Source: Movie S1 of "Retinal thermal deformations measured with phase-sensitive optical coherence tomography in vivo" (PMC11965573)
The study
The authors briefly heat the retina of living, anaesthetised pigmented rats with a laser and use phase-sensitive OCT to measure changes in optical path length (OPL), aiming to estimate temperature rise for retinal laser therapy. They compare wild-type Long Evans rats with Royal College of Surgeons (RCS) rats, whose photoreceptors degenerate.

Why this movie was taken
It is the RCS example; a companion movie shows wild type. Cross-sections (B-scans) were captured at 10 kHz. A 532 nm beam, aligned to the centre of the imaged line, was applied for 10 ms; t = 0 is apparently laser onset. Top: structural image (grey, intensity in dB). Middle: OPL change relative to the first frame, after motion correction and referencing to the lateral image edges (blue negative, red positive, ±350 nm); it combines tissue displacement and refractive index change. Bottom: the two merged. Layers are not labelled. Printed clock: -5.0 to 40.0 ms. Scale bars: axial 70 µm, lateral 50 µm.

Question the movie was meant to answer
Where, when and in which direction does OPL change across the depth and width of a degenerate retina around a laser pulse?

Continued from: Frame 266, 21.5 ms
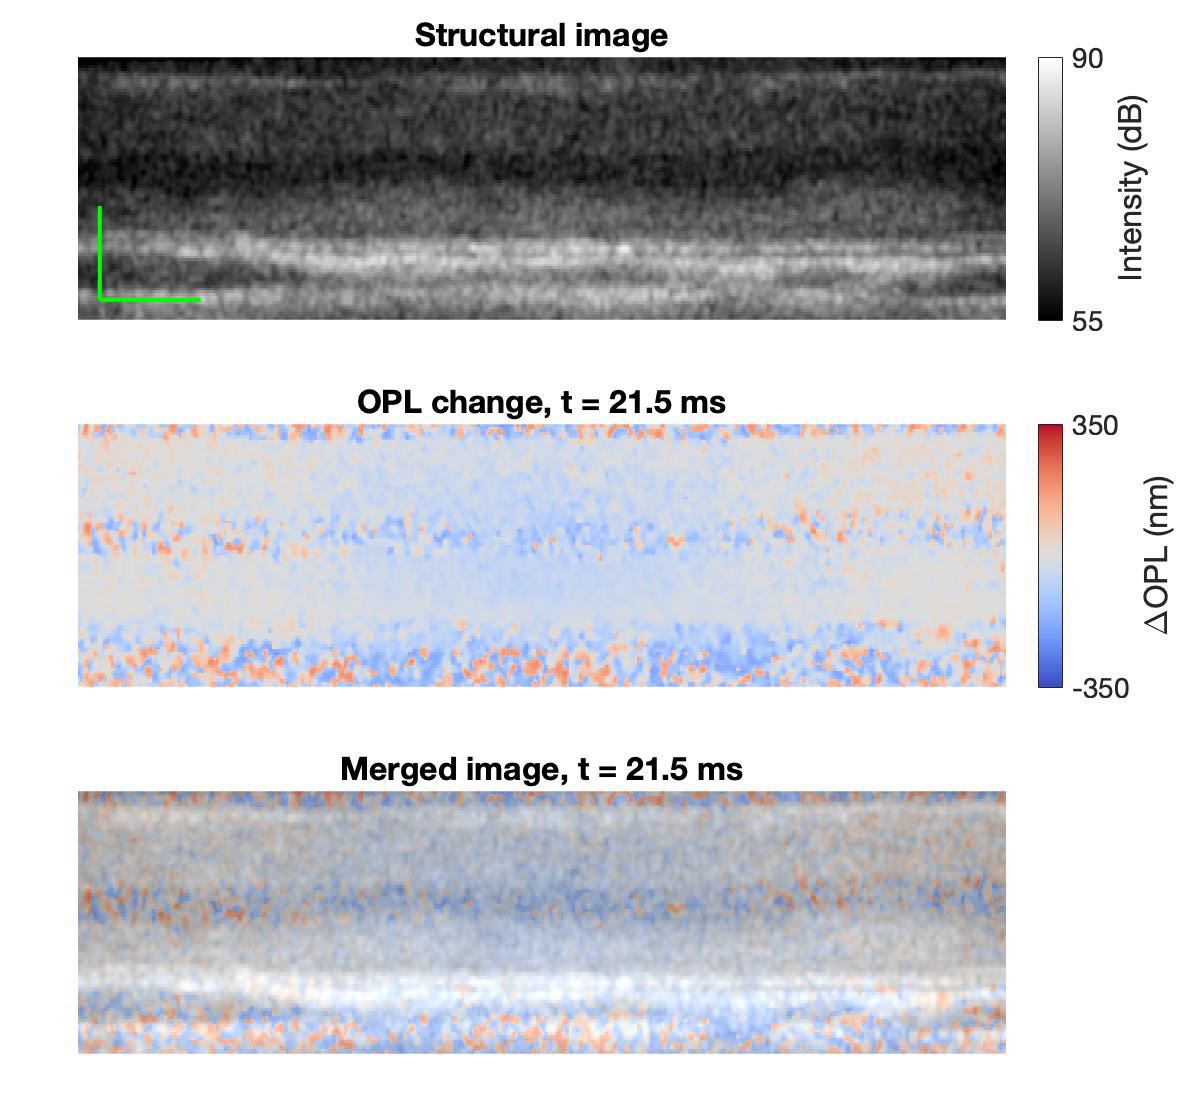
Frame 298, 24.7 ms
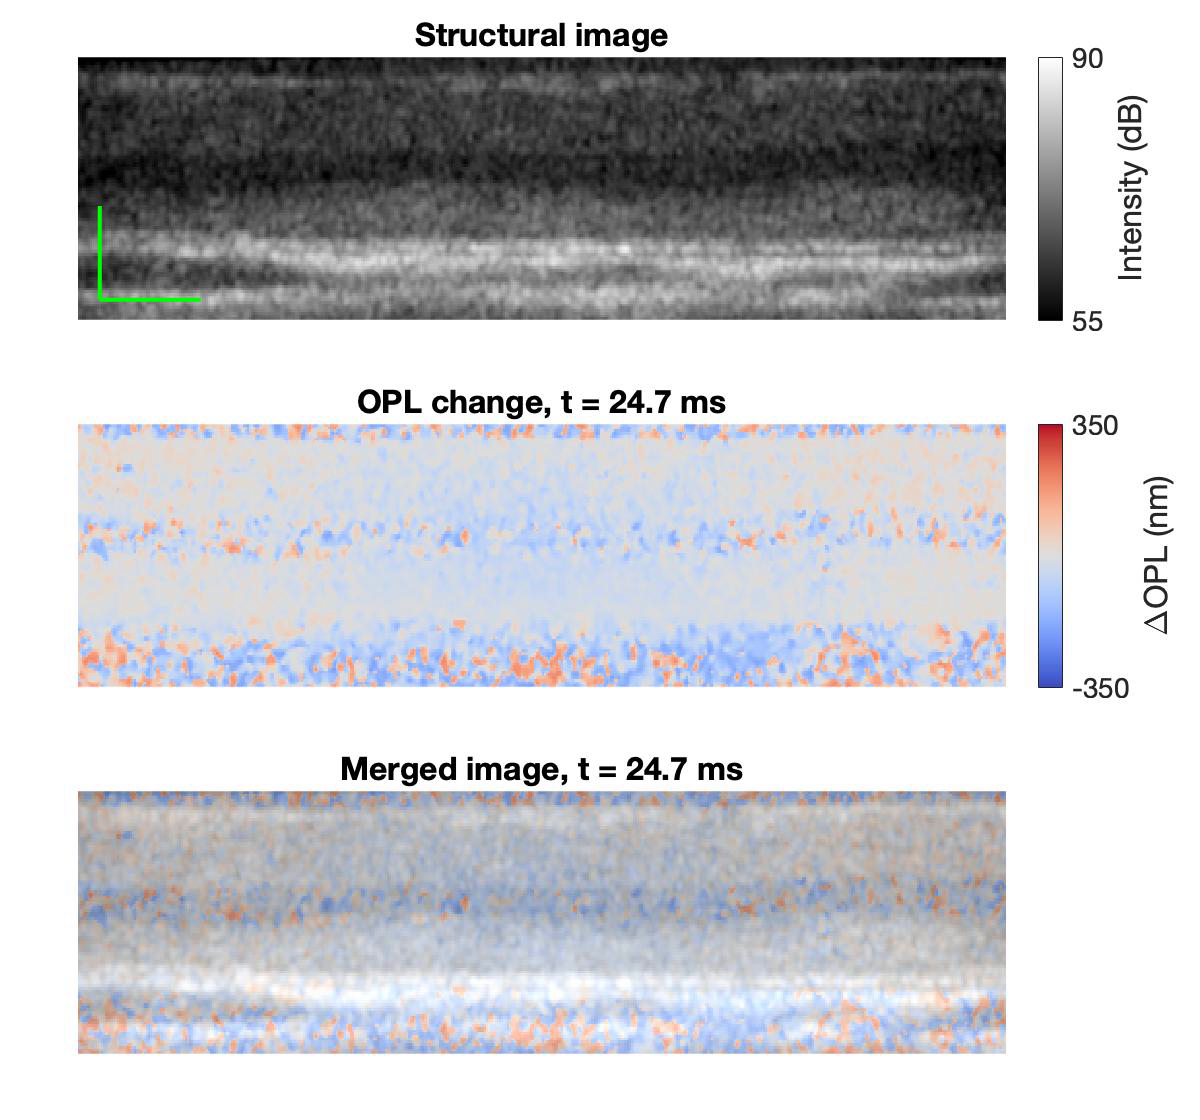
The degenerate retina is still cooling toward baseline, but slowly. Over these 3 ms the debris zone's negative OPL shift on the beam axis has eased from about 55-60 to 40 nm. Heat has diffused nearly 120 µm, close to the full retinal thickness, so the remaining gradients are shallow and drive little further relaxation.

The residual shift is now clearest in the outer inner plexiform layer, at about 50-55 nm, and continues through the inner nuclear layer into the debris zone. It falls to about 15-25 nm in the inner pigmented band and about 20 nm at the vitreal nerve-fibre line. The tissue between the pigment and the inner plexiform layer is therefore still optically thicker by a few tens of nanometres. A remnant of expansion and inward displacement probably persists there, despite index loss acting against it.

Just beneath the RPE, phase is mostly negative across much of the width, while positive speckle clusters deeper under the beam. The negative band extends well beyond the beam's footprint, so it is more likely choroidal drift or decorrelation than heating, and the deeper cluster remains unresolved.

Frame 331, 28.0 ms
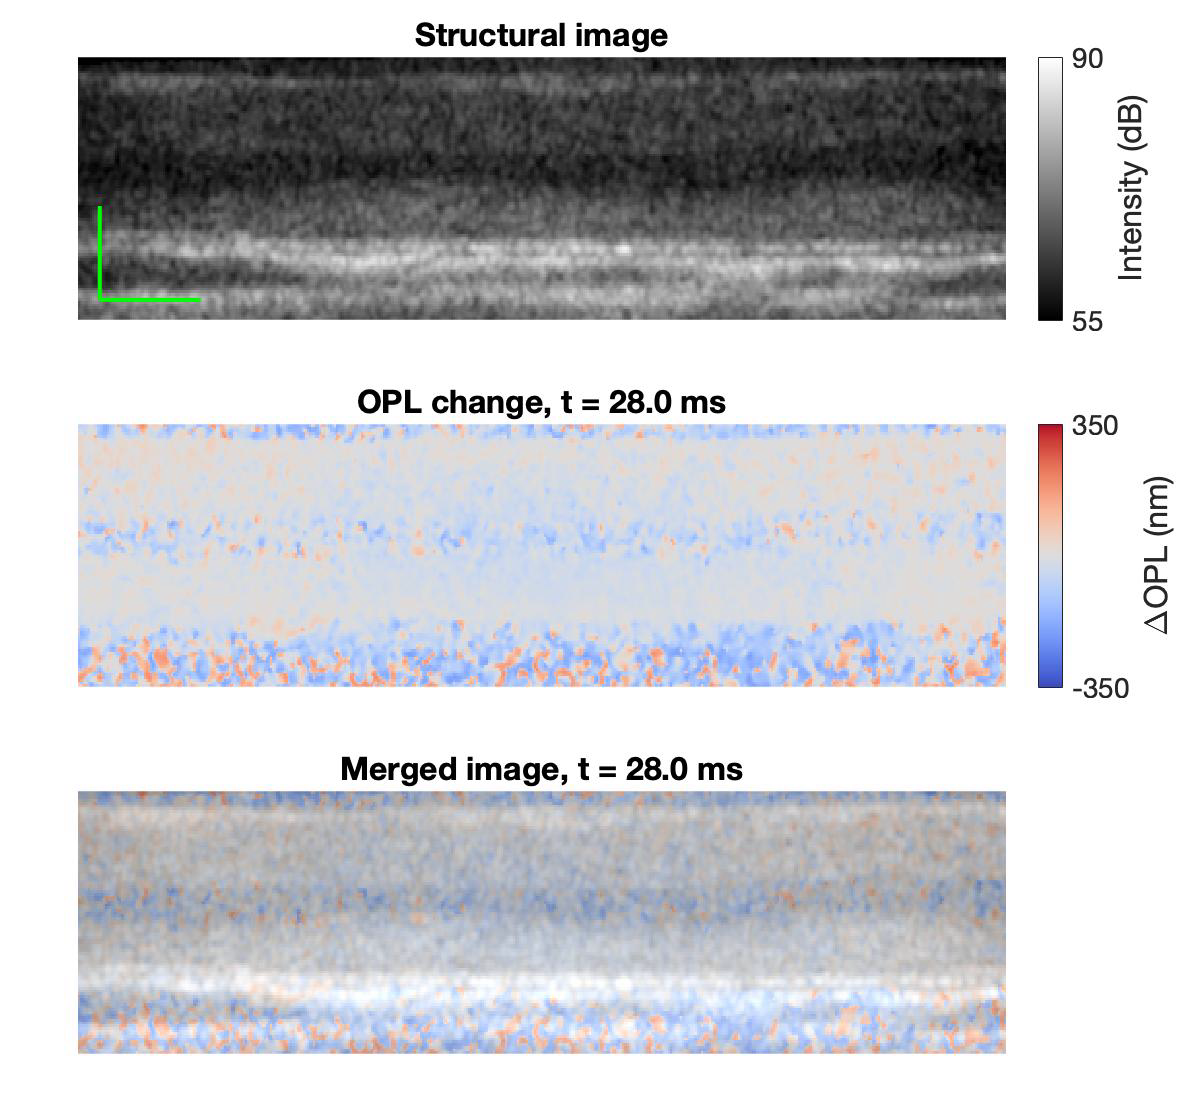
The degenerate retina is in the last part of its thermal recovery, with its remaining heat spread thinly. On the beam axis, the debris zone's negative OPL shift has eased from about 40 to 25-30 nm. The outer inner plexiform layer has eased too but still holds the largest shift, about 35 nm, while the inner pigmented band and the vitreal nerve-fibre line are close to baseline. Heat has now diffused about 125 µm, roughly the retina's full thickness, and a comparable distance sideways, so little gradient is left to sustain a local push. A slight expansion of the layers between the pigment and the inner plexiform layer probably remains.

The inner nuclear layer has lost many of its positive pixels on the flanks and is mildly negative across most of the width, resembling its drift before the laser. It is still about 25-30 nm more negative under the beam, however, matching its neighbours, so a small local response persists on top of that drift.

Beneath the RPE, positive speckle under the beam fluctuates and now looks looser and closer to that on the flanks. Choroidal phase noise could explain this, so I would not call it recovery.

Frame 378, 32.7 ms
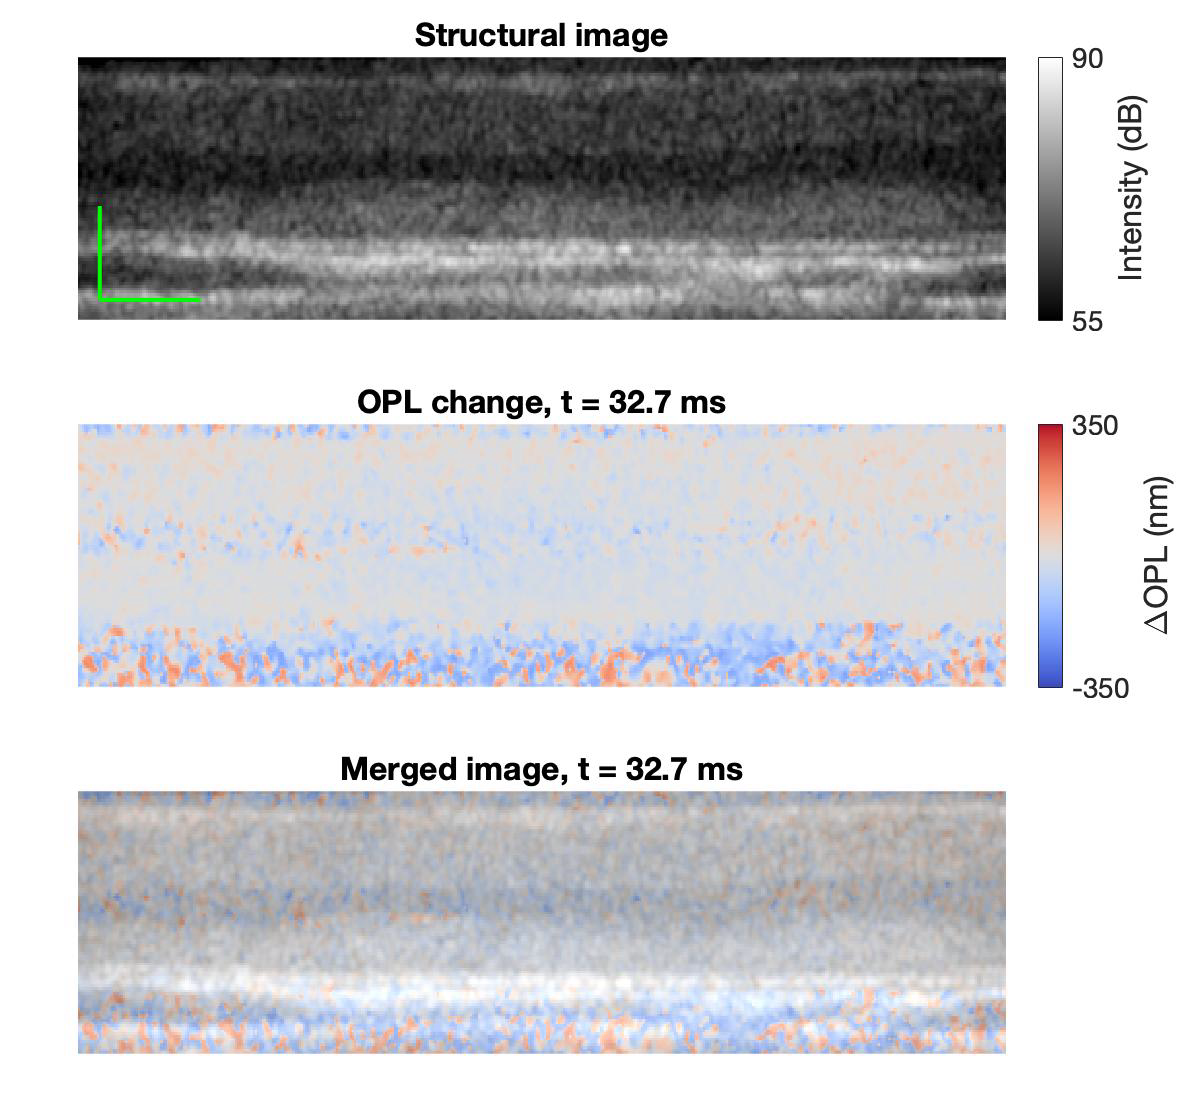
The degenerate retina has almost finished relaxing, and its remaining heat is now too thinly spread to drive much movement. On the beam axis, the negative OPL shift has eased to about 20 nm. It survives only as a faint, broad tint from the outer inner plexiform layer through the inner nuclear layer into the debris zone, against flanks that are neutral to slightly positive. The inner pigmented band and the vitreal nerve-fibre line are back at baseline. Heat has diffused about 135 µm, so a little shared warming probably remains.

The inner nuclear layer has become much quieter across its full width, losing many of its negative and positive pixels. Heat loss under the beam would not calm the flanks too, and random scrambling would not normally reverse. Slow whole-tissue motion, perhaps from pulse or breathing, is therefore a likelier source of its changing phase noise than simple decorrelation.

Beneath the RPE, mixed-sign patches keep rearranging on and off the axis, so they still give no readable thermal signal.

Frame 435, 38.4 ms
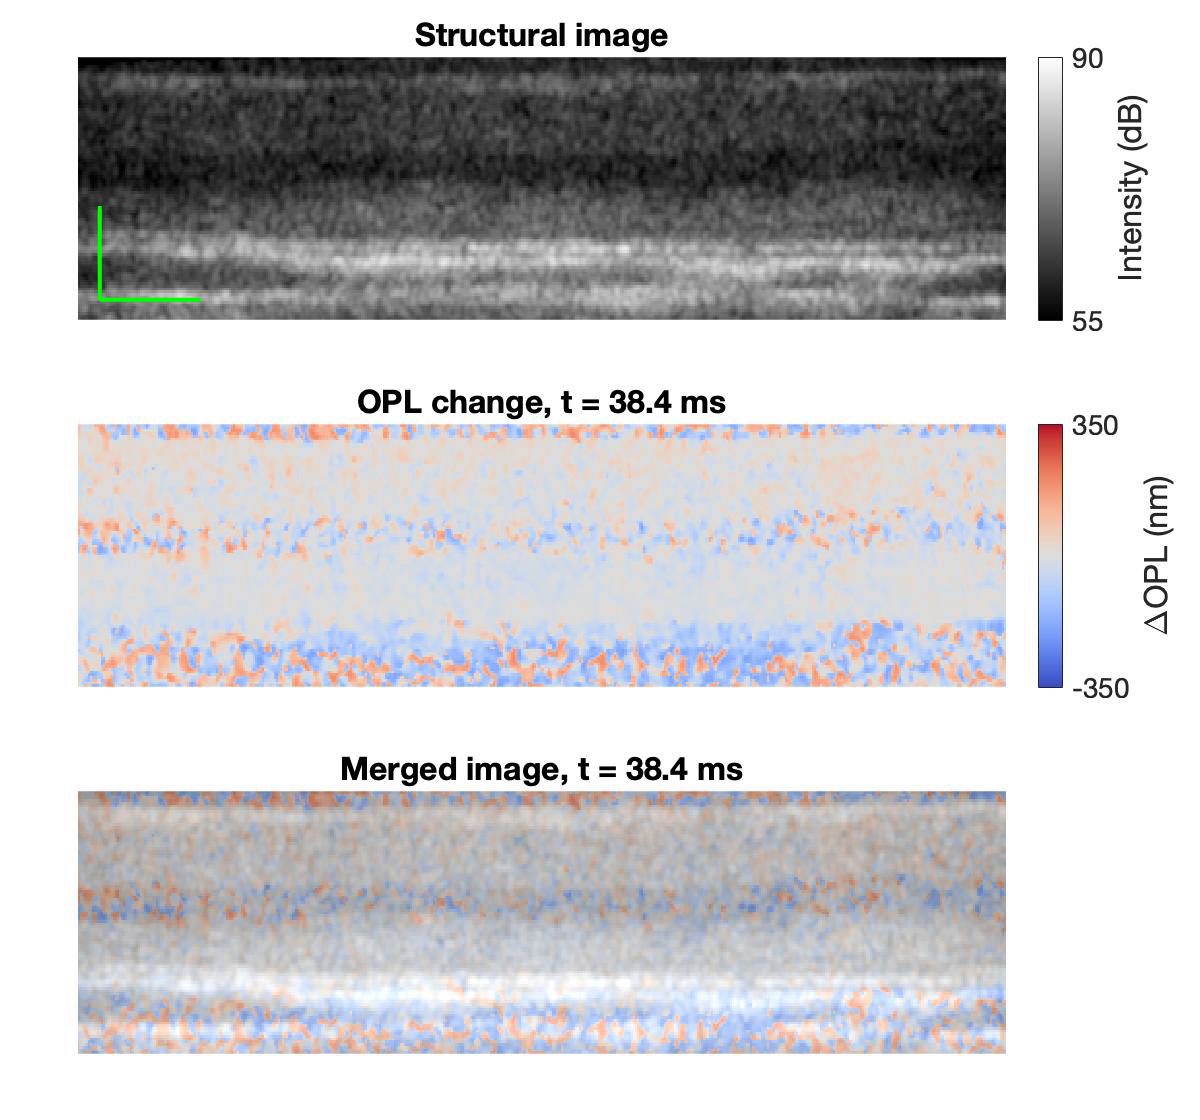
The degenerate retina is now close to baseline, about 28 ms after the laser ended. On the beam axis, only a trace of negative OPL shift remains in the debris zone and outer inner plexiform layer, about 15 nm, and it has hardly declined since about 35 ms. Heat has diffused about 145 µm, so any leftover warming is probably slight and broadly shared. Near-complete return, with unchanged layers, favours reversible heating and expansion. The trace is comparable with slow drifts in other layers, so it neither shows nor rules out a small residual deformation or cell injury.

The inner nuclear layer has become noisy again across its full width, first with more negative pixels, then with positive ones among them from about 37 ms. The vitreal edge changed alongside it, while the brighter layers stayed quiet. Weak backscatter is what these two regions share, so whole-tissue motion probably leaves phase errors and wrapping there.

Choroidal phase is still rearranging without a thermal pattern.

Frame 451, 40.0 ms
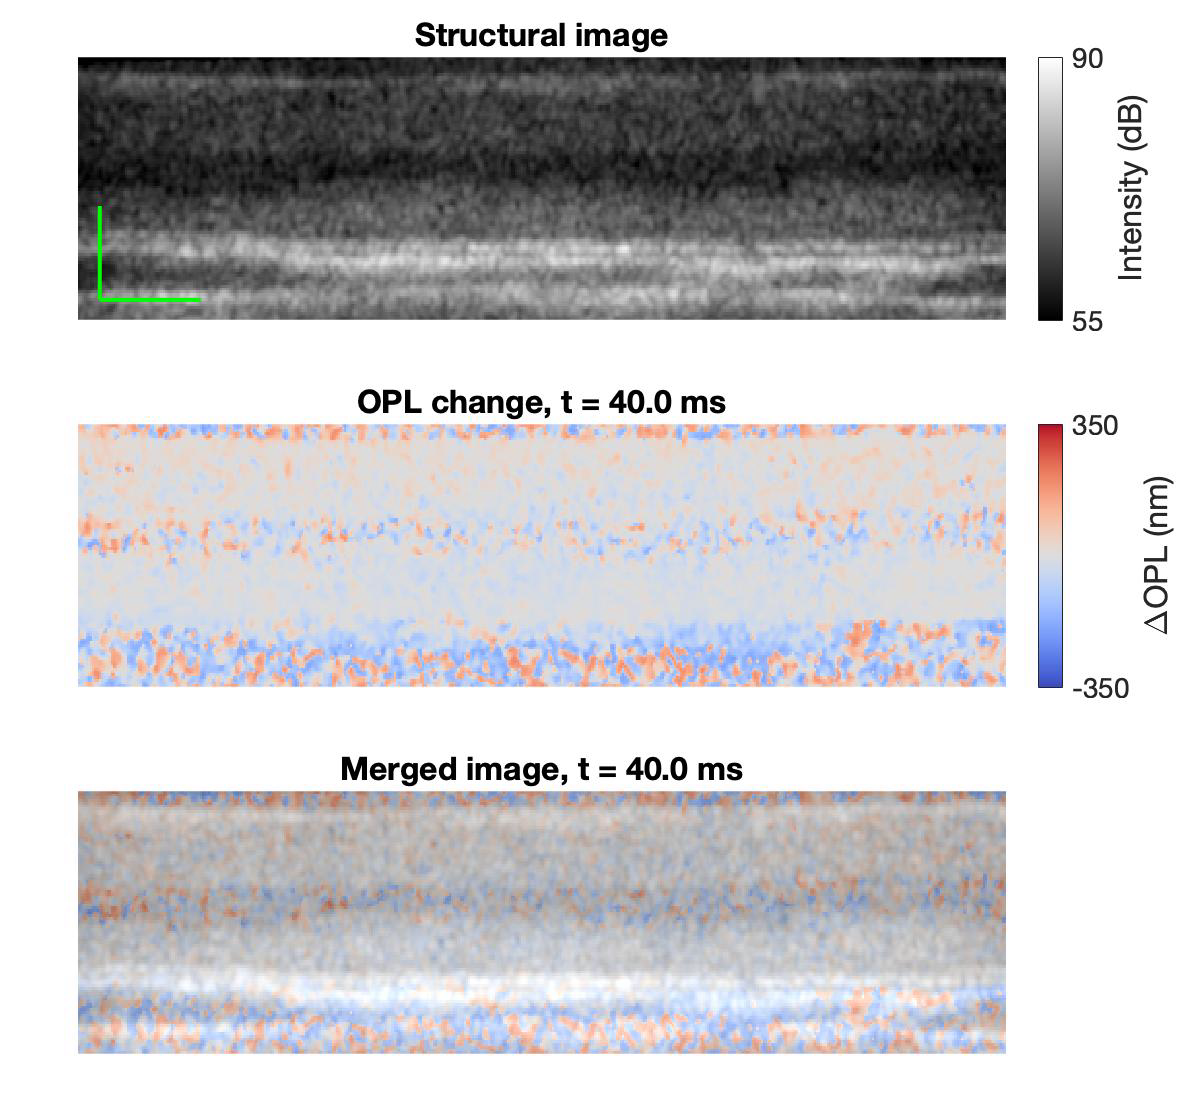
The degenerate retina did not visibly change over these last 1.6 ms and ends close to baseline, 30 ms after the laser. A trace of negative OPL shift, about 15 nm, persists on the axis in the debris zone and outer inner plexiform layer without declining. It is too close to the drift of other layers to call a lasting deformation. The inner plexiform layer is faintly positive on the flanks, more likely residual motion or referencing error than heat. Weak backscatter keeps the inner nuclear layer speckled, and choroidal phase remains unreadable.

Across the movie, the readable response was a single, largely reversible negative shift under the beam, probably tissue pushed inward. It built throughout the pulse to about 290 nm midway through the debris zone, with about 180 nm in the inner pigmented band and 155 nm, spread wider, in the inner plexiform layer. The debris zone halved its shift within 4 ms of laser-off; the outer inner plexiform layer took about 7 ms. Absorption in pigment, thermal expansion and diffusion explain this well, but OPL alone cannot divide displacement from index loss, give a temperature, or show whether cells were harmed.

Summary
In this degenerate rat retina, melanin in the RPE and choroid probably absorbs the laser, so heat and expansion begin beneath the neural layers. Before the pulse, the outer retina was at baseline. A negative OPL shift appeared under the beam from about 0.4-0.5 ms, in the presumed debris zone, the inner pigmented band and, about half as large, the inner plexiform layer. It deepened throughout the pulse, to about 290 nm midway through the debris zone near 10 ms. The inner plexiform layer moved from the outset, before heat should have reached it. Early on, expanding tissue therefore probably pushed the inner retina toward the vitreous. As heat spread, index loss probably added to the shift.

Recovery began within about 0.3 ms of laser-off. The debris zone's shift fell to about 140 nm by 14.1 ms and 40 nm by 24.7 ms, leaving a trace of about 15 nm at 40.0 ms, within the drift of other layers. The footprint widened as it faded. This fast-then-slow decay fits heat diffusion. The layers showed no structural change, but that does not exclude cell injury.

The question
The movie answers this partly. From the vitreal surface to the inner pigmented band, the answer is clear: OPL fell under the beam, most strongly in the debris zone (about 115 µm wide at half its depth), and more weakly and widely in the inner plexiform layer (about 155 nm, 150 µm wide). The change was absent at -5.0 ms, evident by 0.7 ms, largest near 10 ms, receding at 14.1 ms and almost gone at 40.0 ms. Direction is negative throughout the readable layers, including the inner pigmented band (about 180 nm) and, until about 4 ms, tissue just beneath the pigmented bands. After that, phase wrapping probably makes the choroid look positive, so its later direction and size are unresolved. Weak backscatter limits the inner nuclear layer. Edge referencing hides changes shared across the width. OPL alone cannot separate displacement from index loss or give temperature.

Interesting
1. During heating, the shift was strongest midway through the debris zone, not against the RPE. Expansion may accumulate away from the pigment. Lipid-rich debris might expand more than watery tissue, but it is not required: the companion wild-type movie also peaks inner to the RPE, at about 300 nm, in a thin zone that is probably the outer segments. Its inner retina shifts only about 40 nm, so degeneration may change how the push is passed on. With one example each and unmatched conditions, this is a guess. Repeating it across ages as debris accumulates and clears, with histology, would test it.

2. The inner plexiform layer moved early, spread wider and recovered late: its outer part kept about 95% of its shift at 11.2 ms, and from about 20 ms held the largest one. Soft tissue, perhaps including Müller glia, may spread the push, while late warming and expansion of the layers beneath delay recovery. I am fairly confident of the pattern, less of the cause. Varying pulse length, fitting thermo-mechanical models and measuring stiffness after glial disruption could separate these.

3. Positive speckle filled in beneath the RPE under the beam from about 4.5 ms and outlasted much of the retinal recovery. Most of the shallow part arose as abrupt flips from strongly negative values, so phase wrapping is much likelier than outward choroidal displacement. The deeper part may be wrapping, blood flow or multiple scattering. Unwrapping phase through time, lower laser power and OCT angiography masking of vessels would test it.

